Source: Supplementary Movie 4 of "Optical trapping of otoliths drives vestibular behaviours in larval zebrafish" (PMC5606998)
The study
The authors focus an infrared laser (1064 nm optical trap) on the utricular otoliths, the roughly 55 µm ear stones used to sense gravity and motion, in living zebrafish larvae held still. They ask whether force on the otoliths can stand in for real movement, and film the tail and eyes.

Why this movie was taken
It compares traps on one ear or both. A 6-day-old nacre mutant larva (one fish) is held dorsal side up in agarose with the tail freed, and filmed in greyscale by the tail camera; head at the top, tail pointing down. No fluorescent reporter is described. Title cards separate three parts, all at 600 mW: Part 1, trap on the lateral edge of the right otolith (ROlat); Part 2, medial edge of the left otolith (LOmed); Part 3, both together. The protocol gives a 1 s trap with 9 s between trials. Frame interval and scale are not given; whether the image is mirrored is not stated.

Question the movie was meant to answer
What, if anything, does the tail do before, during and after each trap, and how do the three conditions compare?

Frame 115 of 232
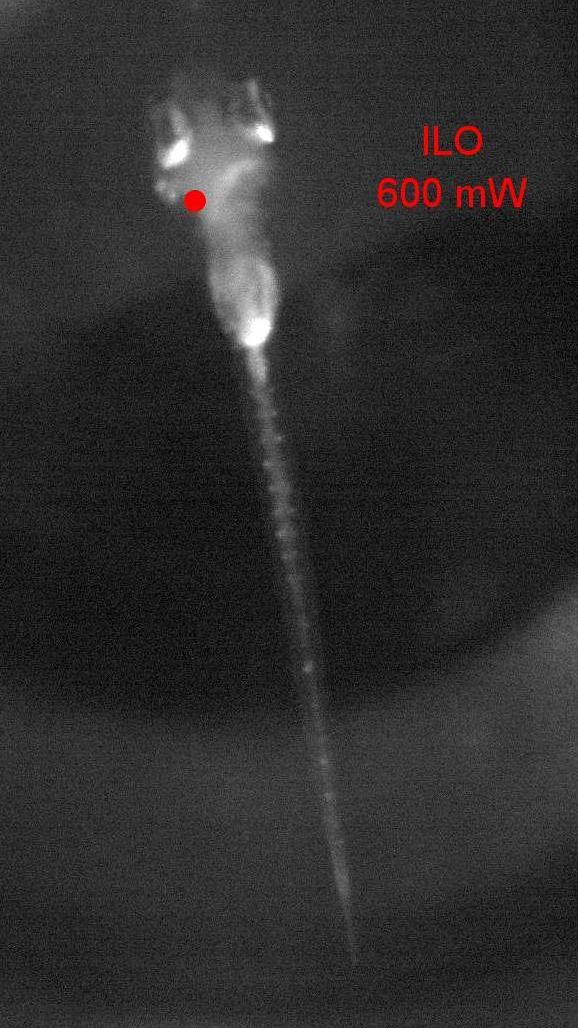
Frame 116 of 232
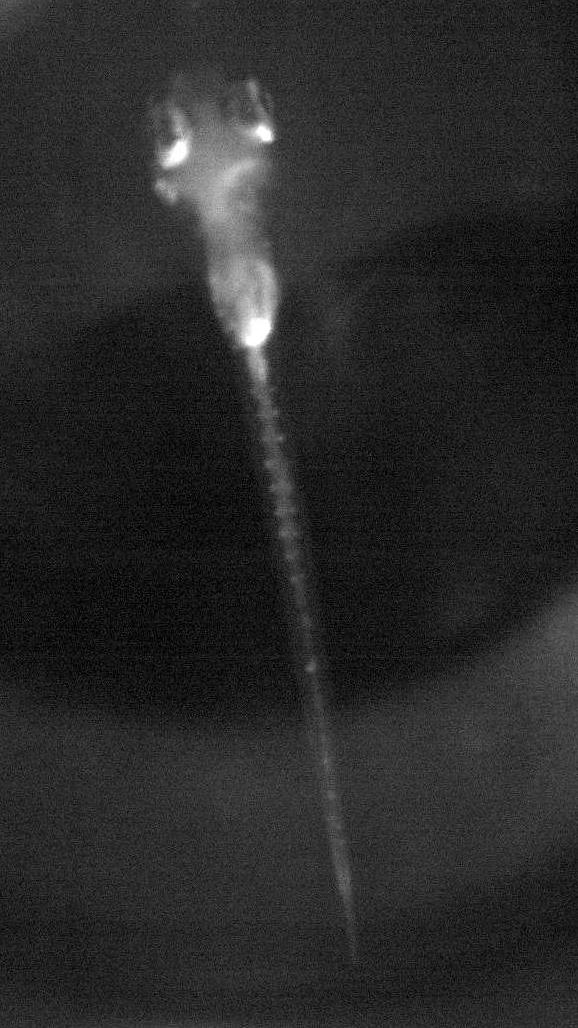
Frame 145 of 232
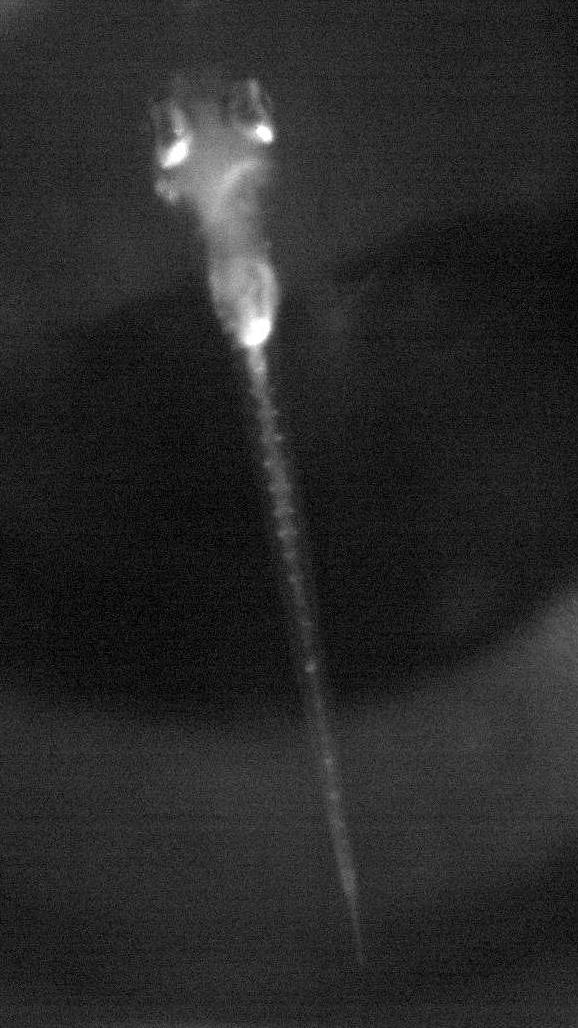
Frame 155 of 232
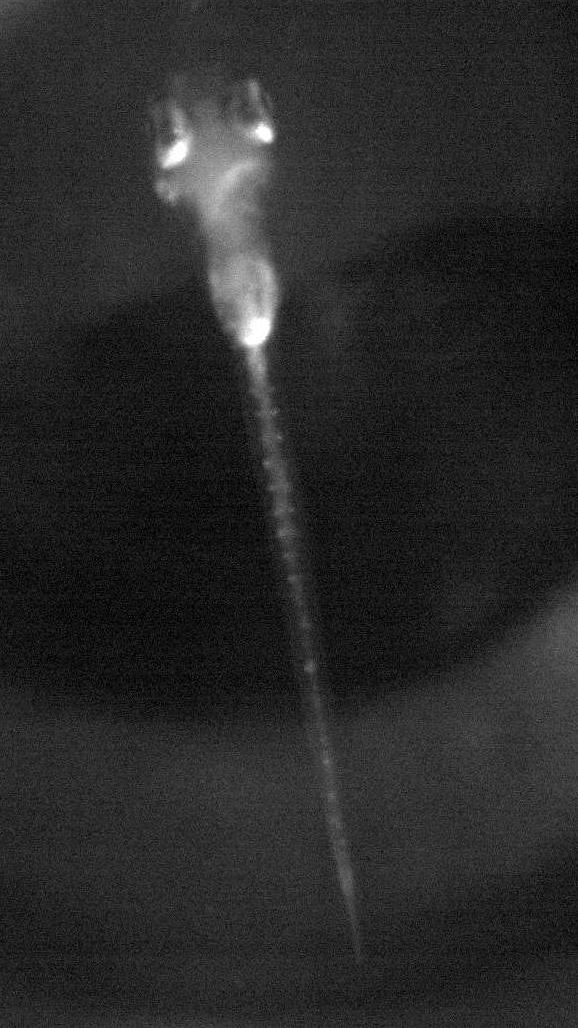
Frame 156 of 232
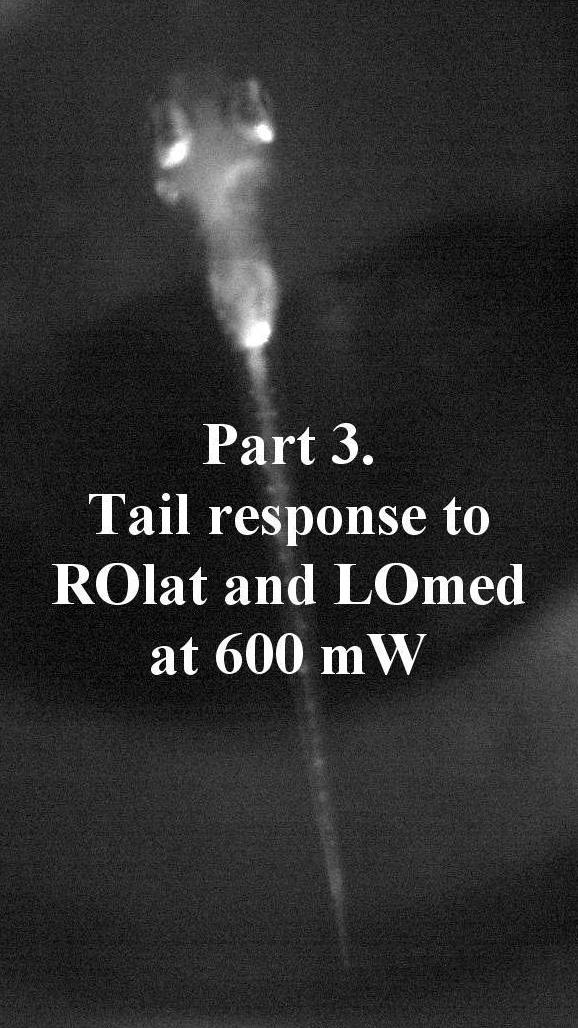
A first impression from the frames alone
Release of the left medial trap drives a larger tail movement than any trap onset, although the trap itself held no bend. Seen: the tail was near its pre-trap line at frame 115. It began moving to the fish's right at 116, was about 1.5 degrees over by 117-118, then sank back. The bend goes far past baseline, so recoil of a hidden bend cannot explain it. ROlat release gave only slow relaxation, so laser-off alone is not the cause. Inference: medial pull may silence most left utricular afferents, which rebound when the stone springs back. Alternatively, medial pull excites the laterally placed, oppositely oriented hair cells and inhibits the rest, so the two cancel during the hold and unmask at release. The background describes no off-response.

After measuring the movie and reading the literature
Releasing an inward-pulled ear stone swings the tail
When a laser that had been pulling a zebrafish larva's left ear stone inward was switched off, the tail bent quickly to the fish's right, although it had held no bend while the laser was on; the paper already reports and plots this.

Larval zebrafish bend the tail when a laser pulls an ear stone sideways. The first reader noticed that in Part 2, where the left stone is pulled inward, little happens during the pull but the tail swings when the laser goes off.

The pixels agree, for one release in one fish. Tracking the tail centre line, I found it at or slightly left of its pre-trap line during the hold (-0.46 to +0.01 degrees). It jumped to +1.54 and +1.63 degrees at frames 117 and 118, then decayed to about +0.5 by frame 150. The head moved 0.1-0.2 pixel across the release. The trial is restless, with small leftward flicks, but the release change is about three times the largest change elsewhere in that part and opposite to the flicks. In Part 3 the red label disappears four frames before the laser glow; at the real release the tail swings 1.44 degrees the same way.

Neither of the two other movies opened has a medial trap, so they serve only as negative controls. Together with Part 1, seven of seven centre or lateral releases gave no fast overshoot, although one lateral release had a late 0.4 degree bend in the onset direction. Laser-off alone is therefore not enough.

The swing goes to the fish's right, where a left lateral trap also sends the tail. The simplest account is that the released stone moves outward again, outward motion being the effective stimulus. That is inference: stone movement and neurons were not recorded. Rebound from inhibition and unmasking of opposed cell groups both have ingredients in published maps, and nothing here chooses between them. Against a simple rebound, the paper says inward traps never moved the eyes, even when the tail reset.

The phenomenon is not new. The paper states it in Results, plots it with statistics in Fig. 3e-g, shows a dip in five of five fish in Supplementary Fig. 5 and draws it in Supplementary Fig. 7. In review the authors call it their most compelling evidence for a physical force on the stone. The movie description mentions it but says 'ipsilateral', where the movie and Supplementary Fig. 7 show a bend away from the trapped ear.

The claim that the release movement exceeds every onset must be narrowed to this clip. Across fish the mean lateral onset (about 1.5 degrees) is roughly three times the off-swing. The observation is confirmed and already published; the mechanism is untested. Interest as a discovery is low.

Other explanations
1. Opposed hair-cell groups cancel during the hold and unmask at release. For: lateral-edge cells prefer medial-down tilt. Against: they are a minority. Test not possible here. About 20%.
2. Laser heating or light-off. For: locked to laser-off. Against: 7 of 7 centre or lateral releases, most at the same 600 mW or lower power, give no overshoot; authors argue the same in review. A medial spot does heat different tissue, which no test here excludes. About 4%.
3. Spontaneous flick in a restless trial. For: flicks occur in Part 2. Against: those are leftward and under 0.6 deg; this is rightward, about 1.9 deg, edge-locked, and a dip is present in 5 of 5 fish averages. About 2%.
4. Mechanical recoil of a hidden tail bend. Against: overshoots baseline by about 1.6 deg. About 1%.
5. Head shift or tracking artefact. Against: head shift across release 0.1-0.2 px. Under 1%.
The remainder is unassigned central mechanisms (for example commissural rebound).

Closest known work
PMC5606998 (opened): nearest; the same result in the same fish, plotted, tested and summarised. Left as new: nothing observational; only the cellular account is missing there, and it is untested here too.
PMC9772181 (opened, passages): utricular hair-cell direction maps; supplies ingredients of both mechanisms; no trap release and no tail.
PMC10006170 (opened, passages): roll tilt bends the body toward the ear-up side via tangential nucleus and nMLF; same direction rule; no off-swing in the passages read.
PMC9908314 (opened, passages): vestibulospinal neurons respond weakly to phasic stimuli; no tail readout.
PMC7705743 (opened, passages): later oscillating-trap work by the same group on hearing.
Favre-Bulle 2018 (Curr Biol) was seen only as a citation, not opened.

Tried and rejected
Head drift, repeated frames and tracker failure as causes. One outlier at frame 118 in a single row band was a tracking error, absent from the centre-line tracker. Laser-off alone, using 7 non-medial releases. Red label as laser timing: background glow shows the laser on 2 frames longer in Part 1 and 4 in Part 3, so 'delayed' responses there are labelling errors. Movie 2 600 mW first failed to track; rerun with a wider search, it gives smooth decay after release, 9.2 deg at frame 41 to 2.2 at 79; its values during the swim bout (frames 25-40) are rough.

